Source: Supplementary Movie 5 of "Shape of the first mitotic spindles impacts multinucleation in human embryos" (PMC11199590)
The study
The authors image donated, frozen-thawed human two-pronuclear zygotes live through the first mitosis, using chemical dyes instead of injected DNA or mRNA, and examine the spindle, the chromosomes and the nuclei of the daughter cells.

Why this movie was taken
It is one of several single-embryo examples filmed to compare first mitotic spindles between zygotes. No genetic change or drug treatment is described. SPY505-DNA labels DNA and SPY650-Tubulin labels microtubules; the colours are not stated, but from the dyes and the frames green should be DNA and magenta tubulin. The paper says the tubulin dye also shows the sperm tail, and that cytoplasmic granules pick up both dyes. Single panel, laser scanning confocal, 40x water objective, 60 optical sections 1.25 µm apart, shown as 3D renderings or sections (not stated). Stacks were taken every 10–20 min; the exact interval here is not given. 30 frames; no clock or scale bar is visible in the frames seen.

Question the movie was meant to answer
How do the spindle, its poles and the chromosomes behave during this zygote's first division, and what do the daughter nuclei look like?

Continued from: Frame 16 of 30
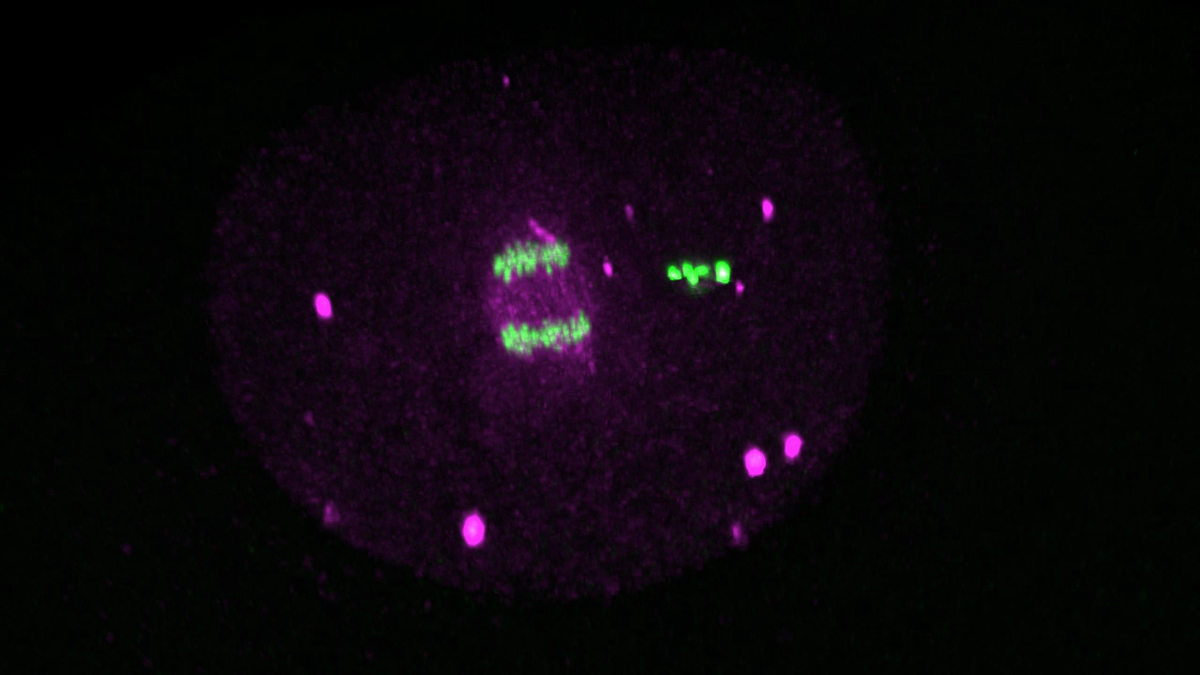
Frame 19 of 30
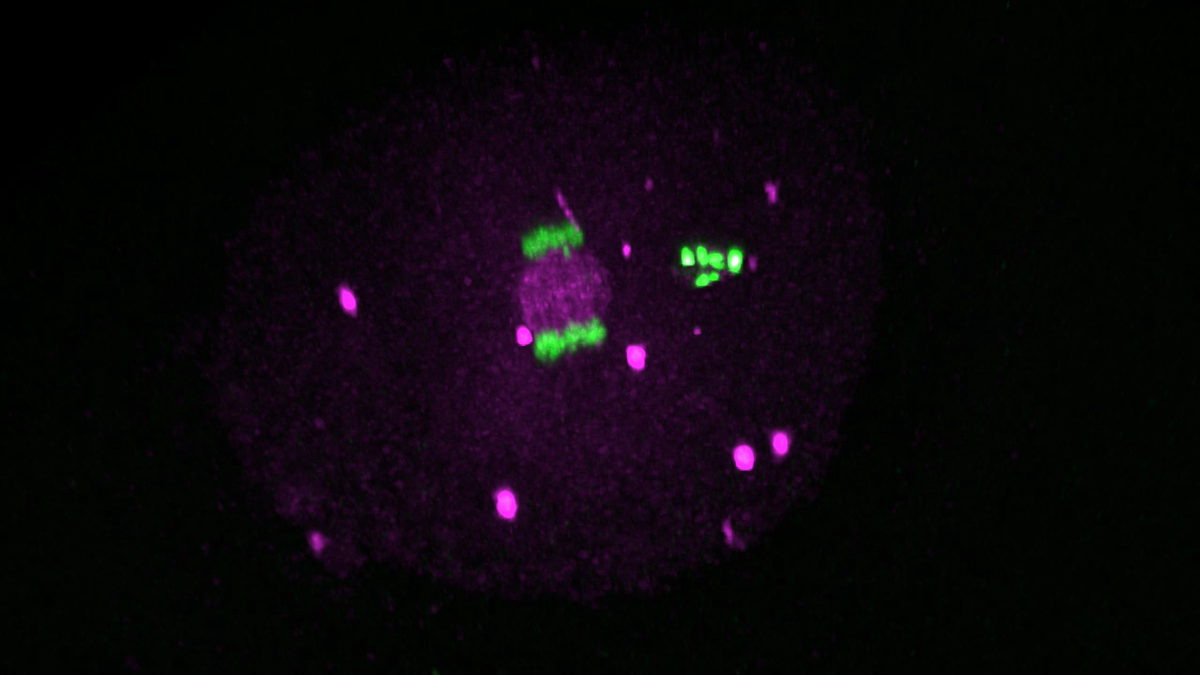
The zygote is in late anaphase, and its spindle is now pushing the two chromosome sets further apart. The gap between them has widened steadily by roughly a third over three intervals (30–60 min at the stated rates), far slower than the initial split. SPY650-Tubulin between them has become a rounded, fibrous barrel, wider than either set. It is probably a central spindle of overlapping antiparallel microtubules that slide apart, with cortical pulling on asters as another possible contributor.

Each set has shortened and become smoother in SPY505-DNA, probably as chromosomes cluster before nuclear envelopes re-form. One small projection keeps trailing inward from the set near the rod, and it stands out more as its neighbours draw in. It could be a long arm or a slightly late chromosome; no DNA bridges the gap.

The rod travels with that set and now extends outward, further supporting a sperm tail. The cell outline bulges unevenly, but no furrow is visible.

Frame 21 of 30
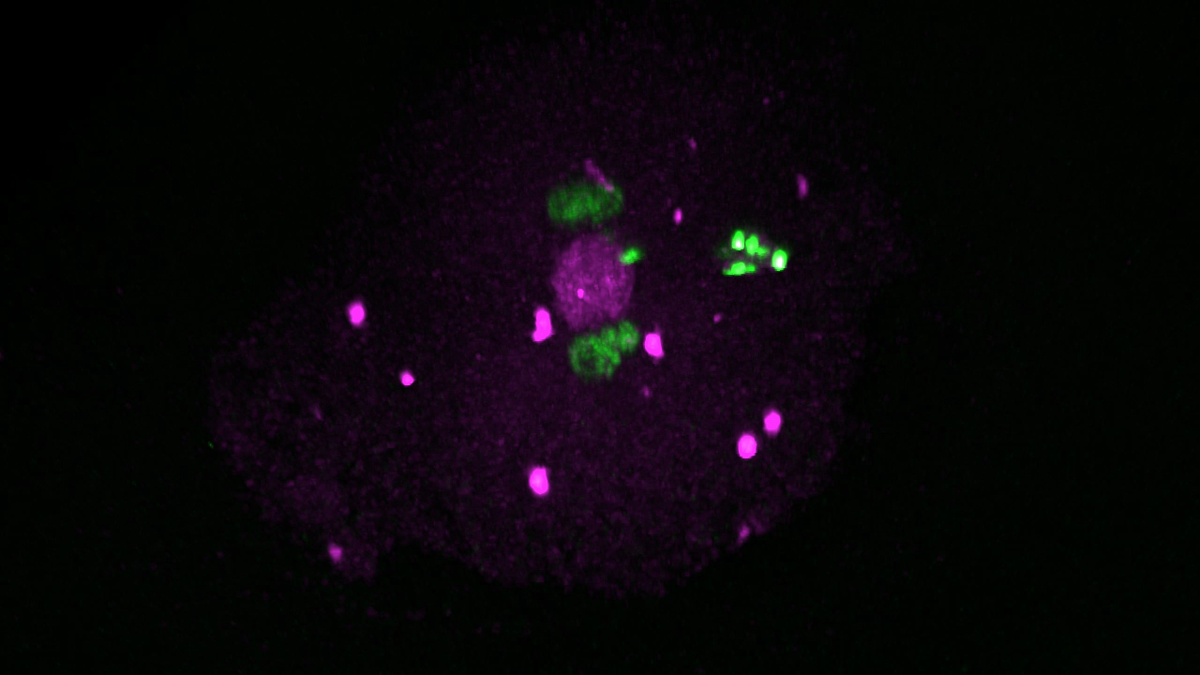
The zygote is now in telophase: it is rebuilding nuclei while the two chromosome sets keep moving apart, their spacing growing by nearly half over two intervals, faster than before. Both sets have thickened, rounded and dimmed in SPY505-DNA, as expected when chromatin decondenses and envelopes re-form, although no envelope is labelled. The set away from the rod has a hollow, rounded main body with smaller lobes beside it, so its chromosomes may be enclosed as a lobed nucleus or several nuclei.

The projection that trailed inward from the rod-side set has drawn out into a knob and then a faint patch of its own, lying between that set and the central spindle. It is probably late chromatin that failed to rejoin its set, and if enclosed alone it could form a micronucleus. A second, much brighter piece of DNA has appeared over the edge of the central spindle. It shifts sideways off the spindle rather than toward a pole, and stays as compact and bright as the polar body while the chromosome sets dim, so it is more likely polar body chromatin at another depth than a lagging chromosome.

The central spindle has become smaller and more compact. The cell surface has pushed out a ragged lobe on one flank, with a dip beside it. This could be early furrowing or cortical fragmentation, but the cell has not divided.

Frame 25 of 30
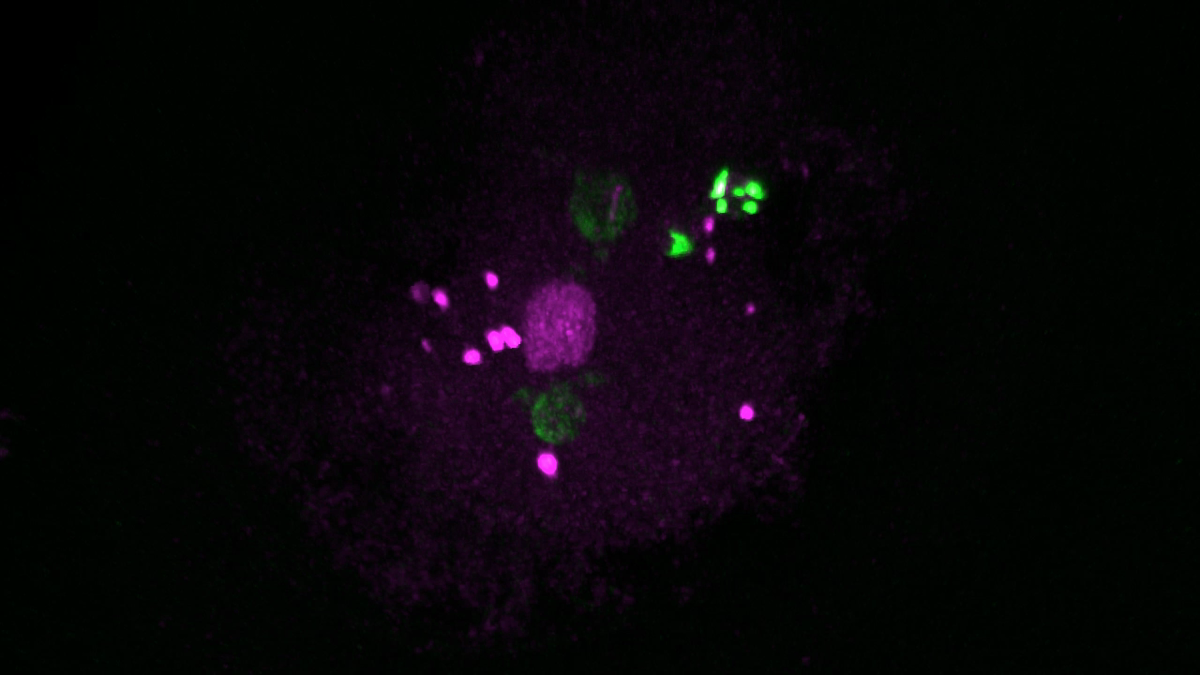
The zygote is rebuilding nuclei around its two chromosome sets, which are still moving apart; their spacing grows by nearly half over four intervals. The rod-side set rounds up and dims in SPY505-DNA, consistent with chromatin decondensing inside a re-forming envelope. The rod now overlies this nucleus. The late chromatin stays behind as faint patches on its midzone side, so it has not rejoined the nucleus and may be forming a micronucleus. The opposite set becomes a rounded body with an adjoining lobe, then a small sphere flanked by faint DNA patches. These could be micronuclei or parts of a lobed nucleus, although tilt and depth may hide connections.

The bright piece faded together with the polar body and then reappeared beside it, which supports polar body chromatin, perhaps the second polar body beside the clumped first one.

SPY650-Tubulin still shows a broad, granular central spindle, slightly narrower but not pinched into a midbody. Clefts have meanwhile deepened around the ragged lobe on one flank, and smaller pieces loosen on the other, so the cortex is cutting into the cytoplasm without a clean furrow at the central spindle. Cytokinesis is not complete, so nuclear re-formation is running ahead of abscission.

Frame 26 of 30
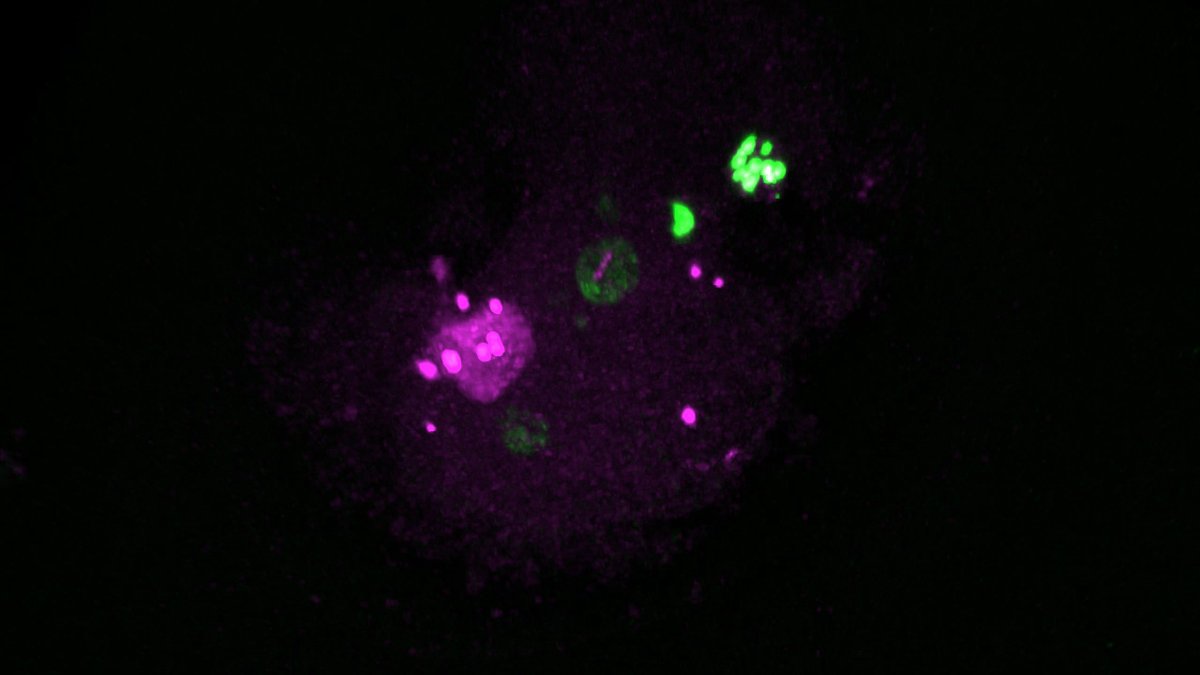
The zygote has largely finished forming its two main nuclei, but its central spindle no longer lies between them. SPY505-DNA shows the rod-bearing nucleus as a crisp, round body, as expected once an envelope has closed around decondensing chromatin; the opposite nucleus is fainter and mottled. Their apparent spacing has shrunk for the first time since anaphase, either because pole separation has ended or because the zygote turned and tilted their axis.

The SPY650-Tubulin body has shifted sideways into the granule cluster and become broader and more irregular. Tilt could contribute, but the microtubules may also be loosening or being displaced by the cortex. A deep concavity now cuts into the cell beside it, on the outer side of the rod-bearing nucleus rather than between the nuclei. The cell is therefore narrowing between this nucleus and a nucleus-free lobe beyond it, and cytokinesis remains incomplete.

The midzone-side DNA patch persists apart from the rod-bearing nucleus, strengthening the micronucleus possibility, and a second faint patch lies beyond it, toward the neck. The patches beside the opposite nucleus are not visible now, through merging or depth. The rod still overlies its nucleus.

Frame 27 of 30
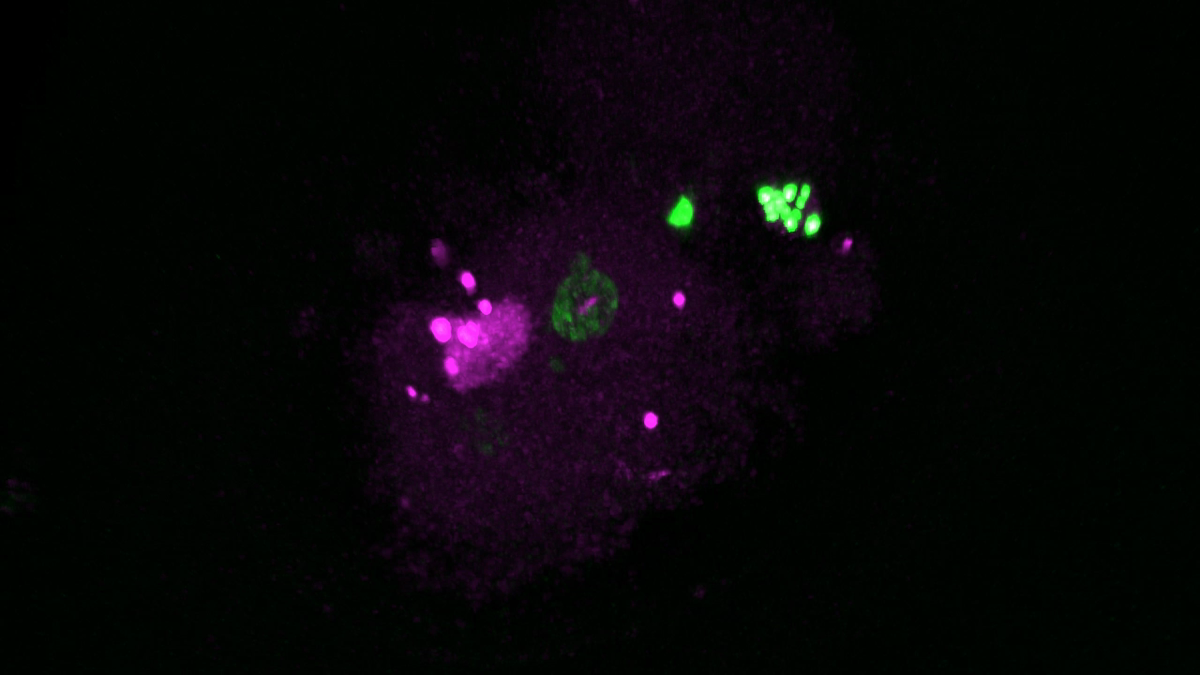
The zygote is maturing its rod-bearing nucleus into an interphase-like form. This nucleus has enlarged slightly, and its SPY505-DNA signal now forms a textured network, stronger toward the rim with darker spaces inside, as expected when chromatin decondenses and spreads along a closed envelope. A small DNA lobe now touches its outer side. It is probably the faint patch that lay beyond the nucleus one interval ago, either joining it or overlapping it in depth. The midzone-side patch has kept nearly the same position relative to the nucleus while both moved, which favours a separate micronucleus over drifting debris.

The opposite nucleus has faded to scattered traces. Decondensation may contribute, but since its sister did not dim, sinking deeper in the turning zygote is more likely.

SPY650-Tubulin shows the displaced midzone body somewhat smaller but no dimmer, so tilt or compaction explains the change better than disassembly. The nucleus-free lobe beyond the rod-bearing nucleus is now more clearly set off from the rest of the cell, while no furrow separates the nuclei. The rod, now shorter and turned, stays over its nucleus.

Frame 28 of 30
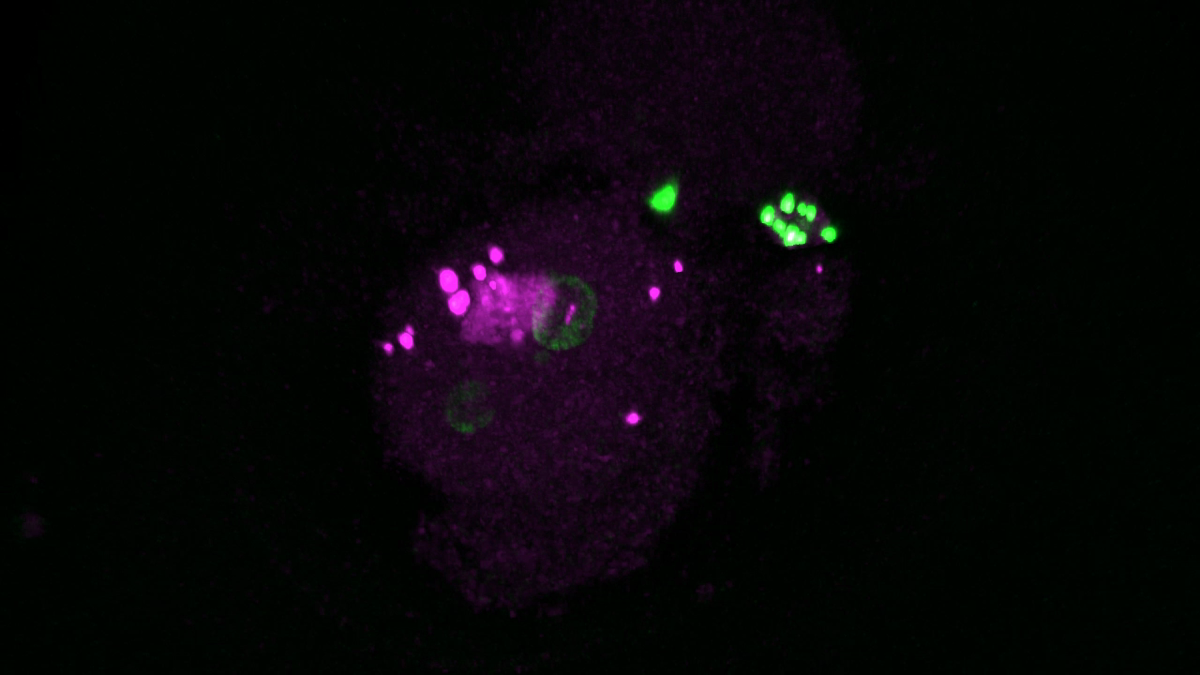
Both main nuclei now look like interphase nuclei. In the rod-bearing nucleus, SPY505-DNA has moved from a network to a thin rim around a darker interior, consistent with further decondensation and chromatin at the periphery inside a closed envelope. The opposite nucleus has reappeared as a smaller, fainter ring, so its earlier fading was mostly depth, and it has rounded up too. Part of its smaller size may still be an off-centre view.

The outer lobe on the rod-bearing nucleus is gone, absorbed or hidden. The midzone-side patch has kept its place just outside the nucleus, so a micronucleus remains likely. The rod has turned but stays over the nucleus.

The SPY650-Tubulin body is broader, has not dimmed and now overlaps the nuclear edge, so the central spindle remnant is stable. The nuclei appear closer together, by approach or tilt, and no furrow runs between them. Both lie in the same cell body, while the nucleus-free lobe beyond the rod-bearing nucleus is narrowing away from it. Cleavage may thus be cutting off cytoplasm instead of separating the nuclei, raising the possibility of a binucleate cell, though no membrane is labelled.

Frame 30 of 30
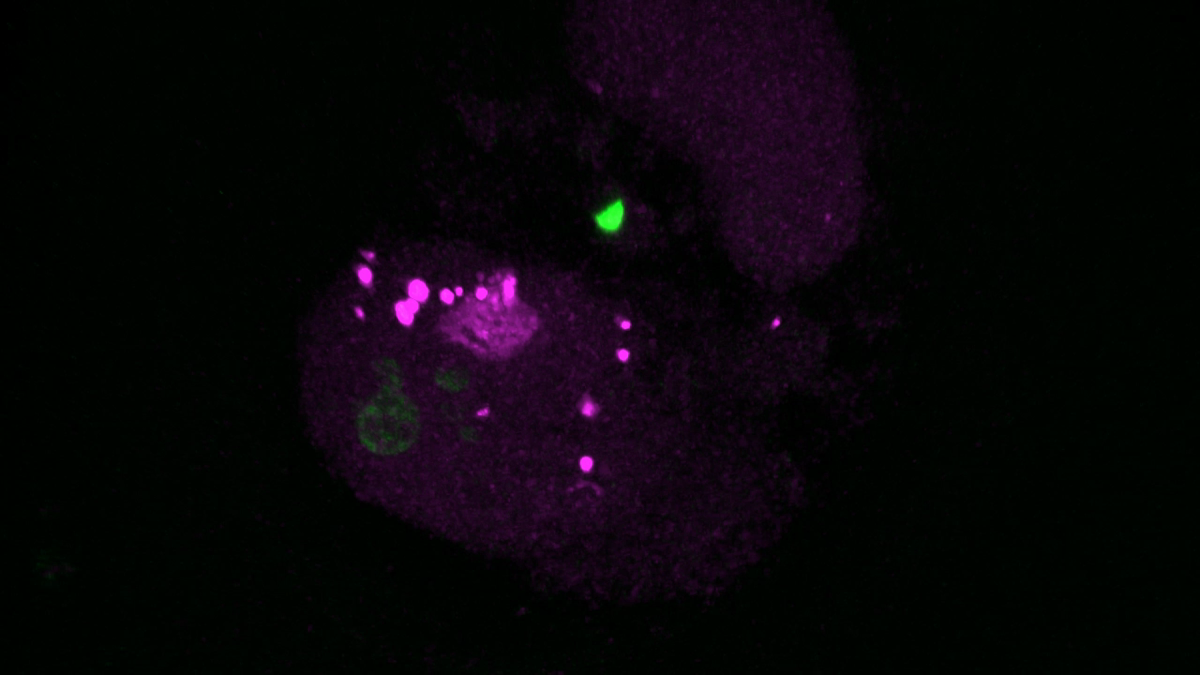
The zygote has now cut off a large nucleus-free lobe. A gap almost empty of tubulin-dye signal, absent two intervals ago, separates this lobe from the cell body that holds the nuclear material and the central spindle remnant. Smaller pieces of cytoplasm lie around them, and no furrow separates the nuclei. Cleavage has therefore probably missed the plane between the two chromosome sets, leaving a binucleate cell and an anucleate one, although no membrane is labelled and a thin link at another depth could be missed.

The nucleus opposite the rod has grown to a larger rim with dark round spaces inside, probably nucleolar precursor bodies, so its small size earlier was partly an off-centre view. SPY505-DNA also shows two smaller lobes budding in a row from it. They resemble the lobes seen beside this set in telophase, which suggests that some chromosomes were enclosed apart from the main mass. Other faint patches nearby could be micronuclei.

The rod-bearing nucleus faded to traces within one interval, inside the same cell body, most likely by leaving the imaged depth as the cell turned; a small tubulin-positive piece near the patches may be the rod. SPY650-Tubulin still shows a fibrous body near the cortex, so central spindle remnants persist into interphase.

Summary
The zygote gathered its chromosomes on a slowly built spindle, separated them abruptly and rebuilt nuclei, but its cleavage cut off nucleus-free cytoplasm instead of parting the nuclei. Times assume 10–20 min per frame from the movie's start. Condensed chromosomes were first scattered with no clear spindle. SPY650-Tubulin then rose at two opposite sites (frame 3, 20–40 min), and microtubules probably captured and slid chromosomes inward, completing a plate by frame 6 (50–100 min). The plate held for about nine intervals (90–180 min); checkpoint control probably maintained this wait. One pole narrowed early in metaphase but lost its focus again before anaphase (frames 12–15). Chromatids separated within one interval (frame 16, 150–300 min). A tubulin-rich central spindle formed as the sets moved apart, slowly and then faster. From frame 21 (200–400 min) chromatin dimmed and rounded, a small piece of late chromatin stayed behind near one set, and the cell surface became lobed. Rimmed, interphase-like nuclei appeared by frame 28 (270–540 min). By the last two frames (280–580 min) a clear gap separated a nucleus-free lobe from the body holding the nuclei and the central spindle remnant.

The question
Spindle behaviour is clear: it was bipolar, with unequal poles. The strand-bearing pole tapered throughout, while the other was broad at first, pointed in early metaphase, then skewed and finally flat just before anaphase (frame 15), so one pole was poorly focused. In a zygote of the same study with two pointed poles (Movie 3), the tips stayed sharp up to anaphase. Alignment is also clear: late outliers, including one beside the blunt pole, reached the plate (frames 5–6). Segregation was mostly bipolar with no bridge, but chromatin trailing from the strand-side set (frames 16–20) became a separate patch (frames 21–28), probably a micronucleus. The brighter midzone piece of frames 20–21 was more likely polar body chromatin. The opposite nucleus was lobed, with small DNA bodies nearby. The movie does not establish chromosome numbers.

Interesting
First, a tubulin-positive rod lay at one pole, travelled with its chromosomes and later overlay that nucleus (frames 1–28). It is probably a sperm tail, since the sperm axoneme associates with one spindle pole in human zygotes (PMC5992222). The well-focused pole is therefore probably the one with the tail-bound centriole. Confidence is moderate, because a peripheral filament is a rival and the rod is much shorter than the pole-attached tail in Movie 6. Centrin and acetylated tubulin staining after imaging would test this.

Second, a well-aligned plate still gave late chromatin and nuclear lobes, and the late chromatin trailed from the set at the focused pole. In other human zygotes, lagging chromosomes can form micronuclei (PMC9643329). Faulty attachment or poor clustering as envelopes re-formed could each explain this. Confidence is moderate for the late piece and low for its cause. Faster imaging, followed by lamin and centromere staining, would separate these explanations.

Third, both nuclei and the central spindle remnant ended in one cell body while a nucleus-free lobe separated (frames 26–30). In Movie 3, by contrast, the remnant stayed between two nuclei that ended in separate cells. Here cleavage probably missed the plane between the nuclei, leaving a binucleate cell and an anucleate one. Confidence is moderate without a membrane label. A membrane dye, full-depth stacks and longer imaging would show which cell holds each nucleus.

